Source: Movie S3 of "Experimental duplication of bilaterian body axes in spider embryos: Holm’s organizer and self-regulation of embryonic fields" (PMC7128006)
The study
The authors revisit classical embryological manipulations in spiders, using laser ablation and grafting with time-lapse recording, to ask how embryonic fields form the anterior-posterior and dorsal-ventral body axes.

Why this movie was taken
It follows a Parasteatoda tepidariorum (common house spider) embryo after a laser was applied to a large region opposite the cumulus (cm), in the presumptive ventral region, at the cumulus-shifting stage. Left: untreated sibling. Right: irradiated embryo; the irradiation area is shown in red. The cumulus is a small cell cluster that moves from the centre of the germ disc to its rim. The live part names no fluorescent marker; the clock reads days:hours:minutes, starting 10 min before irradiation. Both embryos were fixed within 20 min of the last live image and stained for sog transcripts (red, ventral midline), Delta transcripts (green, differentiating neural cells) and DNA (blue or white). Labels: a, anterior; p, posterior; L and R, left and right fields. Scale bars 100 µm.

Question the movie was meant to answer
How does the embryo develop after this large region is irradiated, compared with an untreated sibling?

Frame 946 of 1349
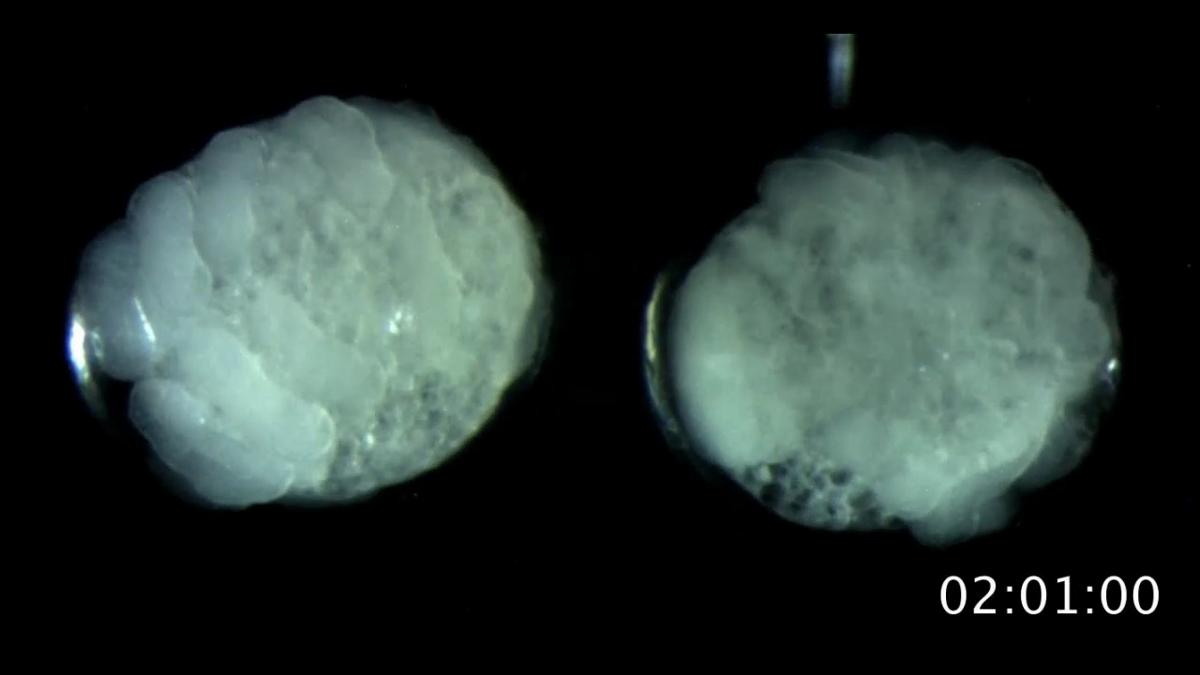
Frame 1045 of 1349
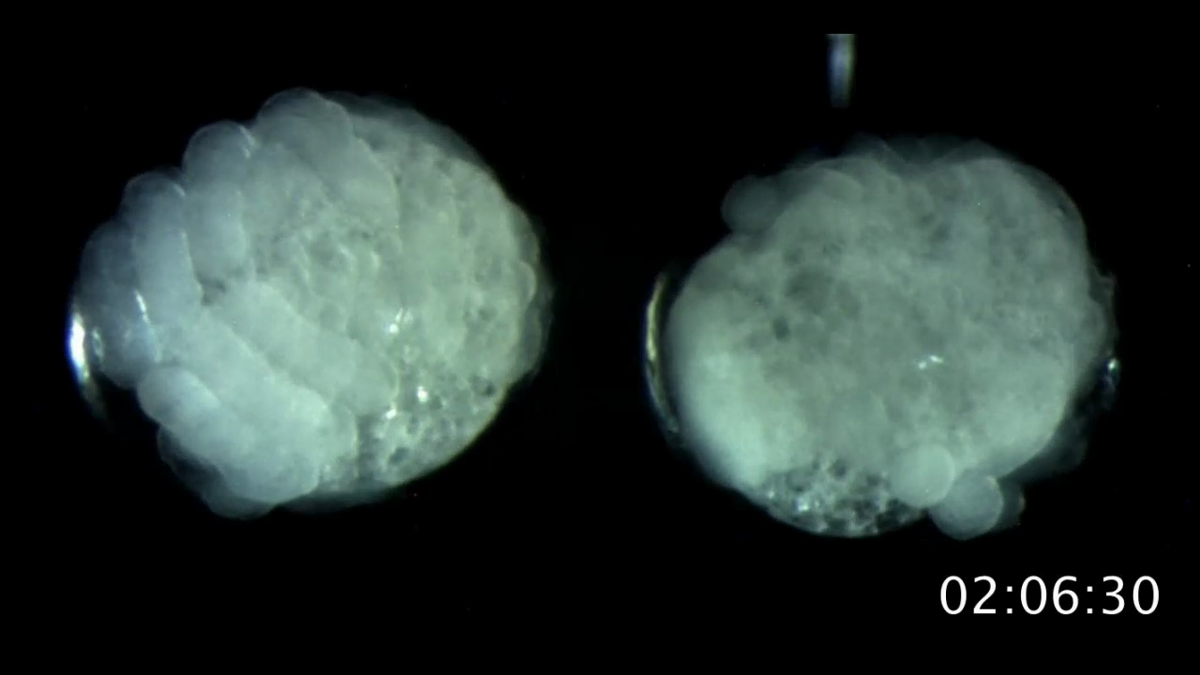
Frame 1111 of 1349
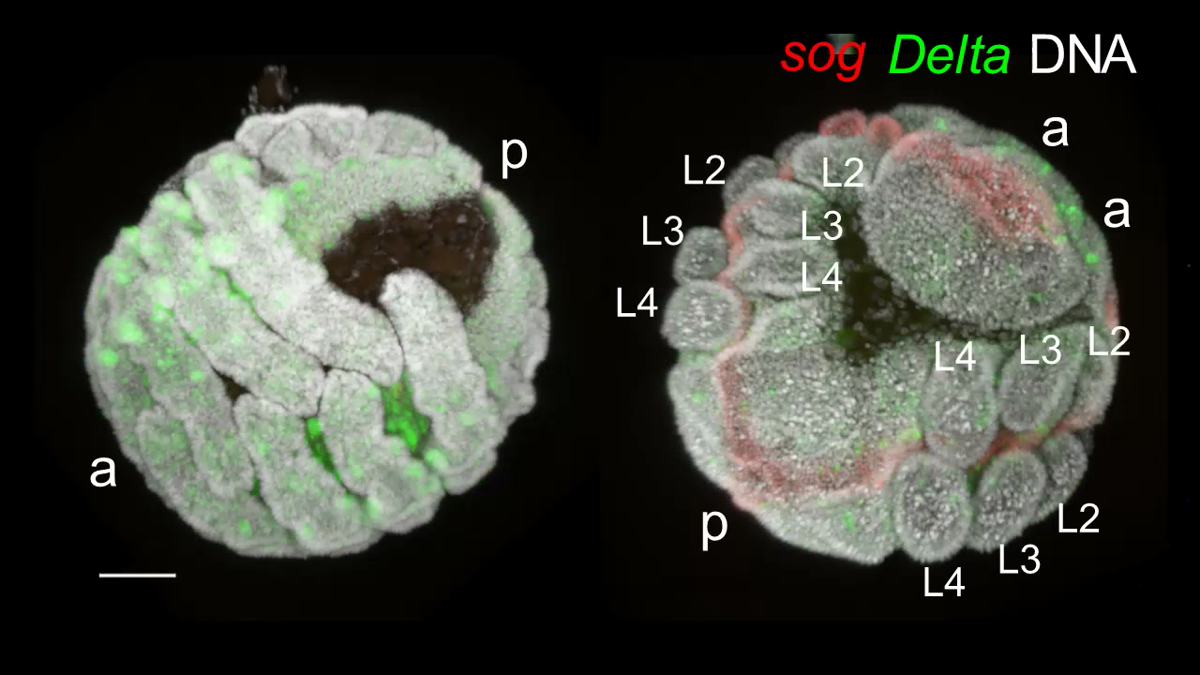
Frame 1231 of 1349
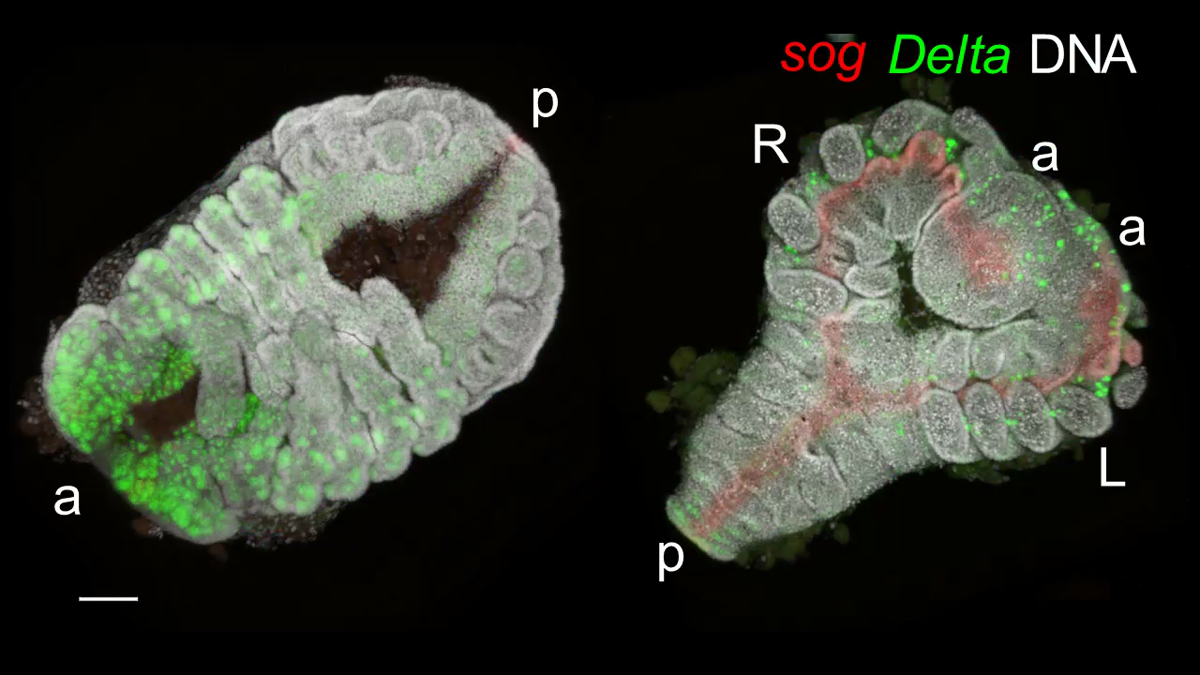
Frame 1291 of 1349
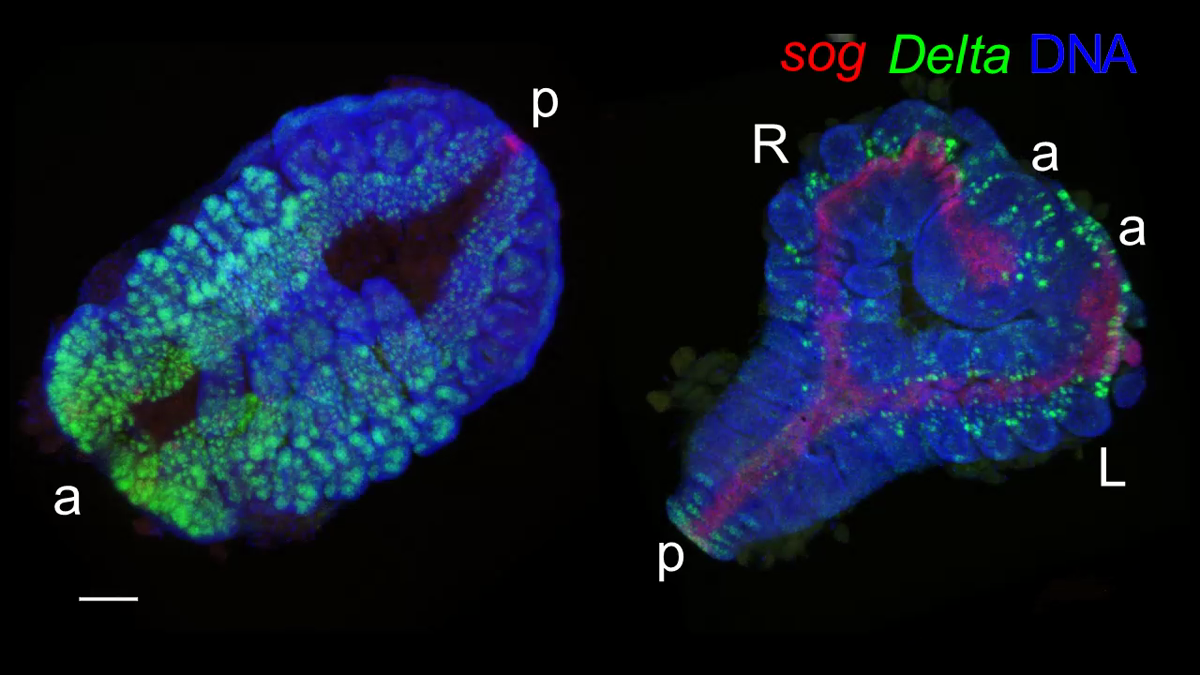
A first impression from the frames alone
Limb buds form on the wound side of each new midline although only one cumulus was seen. L2-L4 are labelled on both sides of each sog line, so each field made an inner limb row beside the wound, far from the only visible cumulus. In the accepted scheme, cumulus-derived Dpp sets dorsal fate and Sog supports ventral fate. Wound-side cells, originally nearest the ventral territory, apparently took lateral fates. This could come from rescaled Dpp/Sog signalling, a new Dpp source at the wound edge or extraembryonic border, or local self-organisation of the separated field. No live signalling marker distinguishes these.

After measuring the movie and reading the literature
Wounded spider embryo grows legs beside the wound
In one spider embryo whose future belly-side cells were killed, two half-joined bodies formed, each with legs on both sides of its midline including the side facing the wound, which the authors already describe and discuss with the same main explanations.

What is missing comes first: no pMad or dpp stain, lineage label or knockdown exists for this ablated embryo, so the cause of the wound-side limbs is untested. The pattern itself is plain, in one embryo, and the authors report it.

A spider's cumulus brings Dpp to one side of the germ disc, which becomes extraembryonic. Limbs arise along the germ band's dorsal edges and sog marks the ventral midline (Fig. 1C). Here a laser killed tissue opposite the cumulus. Two sog arms join one posterior stripe, and legs L2-L4 are labelled on both sides of each arm: 6 of 6 labelled levels, in 1 of 1 filmed embryo. In the flat mount, sog lies about 129 µm from the outer edge and 121 µm from the gap on the left arm, 102 and 121 µm on the right.

Not every measurement agrees with a neat mirror image. In the whole mount the same distances are unequal. Inner limbs match outer ones in the left field there, yet all four drawn in the flat mount are smaller. Delta is weaker on the right arm's inner side at all three thresholds. Folding and projection could explain these, but balanced halves are not shown.

The live film shows one cumulus, a gap by four hours, then debris for over a day. It does not show where inner limb cells came from. That they were once near-ventral is inferred, helped by the complete outer row in each field.

Neither other movie repeats the manipulation. Grafting a cumulus gives limbs on both sides of ectopic extraembryonic tissue. Two smaller ablations elsewhere gave no doubling, and the embryo without a visible cumulus shift still formed a dorsoventral axis, late. Fig. 4K's legend reports duplicated axes in 4 of 5 further embryos; inner limbs could not be scored in most.

The paper states that each doubled germ band has some bilateral limb pairs, and that extraembryonic-like cells filled the irradiated region and acted with surrounding dorsal features. It proposes Sog shuttling of Dpp with self-enhancement, or organiser-like injured cells, and asks for tests. Fig. 5 shows pMad along the normal extraembryonic border. Tarantula grafts and an insect model show related routes to doubling.

The best account is separated fields regulating around a new dorsal-type border, about 75% as a description. What makes that border dorsal remains open. Nothing in the observation goes beyond the paper.

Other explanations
1. Wound-edge cells become an organiser-like Dpp source (about 30% as mechanism). For: ectopic extraembryonic-like tissue at the wound; an added BMP source suffices in tarantula. Against, weakly: 0 of 2 Movie S1 ablations doubled, but at a different site, smaller, one of them on the cumulus itself. Missing test: pMad/dpp after ablation.
2. Displaced original lateral cells make the inner limbs (about 15%). For: debris hides cell movement. Against: a full outer L2-L4 row also exists in each field, so one original row cannot supply both without new allocation. Missing test: lineage label.
3. Unseen second cumulus (about 2%). Against: none on the visible face; 4 of 5 further ablated embryos had duplicated axes by legend. The far side is unseen.
4. Projection or mislabelling (about 2%). Against: whole and flat mounts of the same embryo agree.
5. Rim or extraembryonic cells spread into the gap and dorsalise its edges (about 10-20%, overlaps with 1). For: the wound reaches the disc rim. No direct evidence. Missing test: lineage label.

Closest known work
Nearest: PMC7128006 (source, opened). Same embryo, same observation, same main mechanisms. Left as new: nothing in the observation; only rival 5 (spreading rim cells) is not named in the passages read, and it is untested.
PMC7128004 (opened): tarantula axis duplication by cumulus graft (12 embryos) or local BMP activation, with pMad at the ectopic field; differs because a BMP source is added.
PMC4423117 (opened): BMP/Sog model reproducing insect fragment twinning; simulated, different animal.
PMC7082966 (opened): review restating the laser duplication.
PMC9574639 (opened): dorsal field review.
PMC5574703 (opened): Ets4 and the cumulus, background.
Holm 1952 and Sekiguchi 1999 are known only as cited in the source; not opened.

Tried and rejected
Second cumulus on contrast-enhanced frames: none on the visible face, far side unseen. Inner-outer limb size: whole and flat mounts disagree. Delta balance: left depends on threshold, right weaker inside at all 3 thresholds. Midline centring: near-equal in flat mount, unequal in whole mount. Tracking inner limb cells back: blocked by debris and yolk. Scoring inner limbs in Fig. 4K: not resolvable in most embryos. Later pMad or lineage test of ablated spider embryos: none among search results.

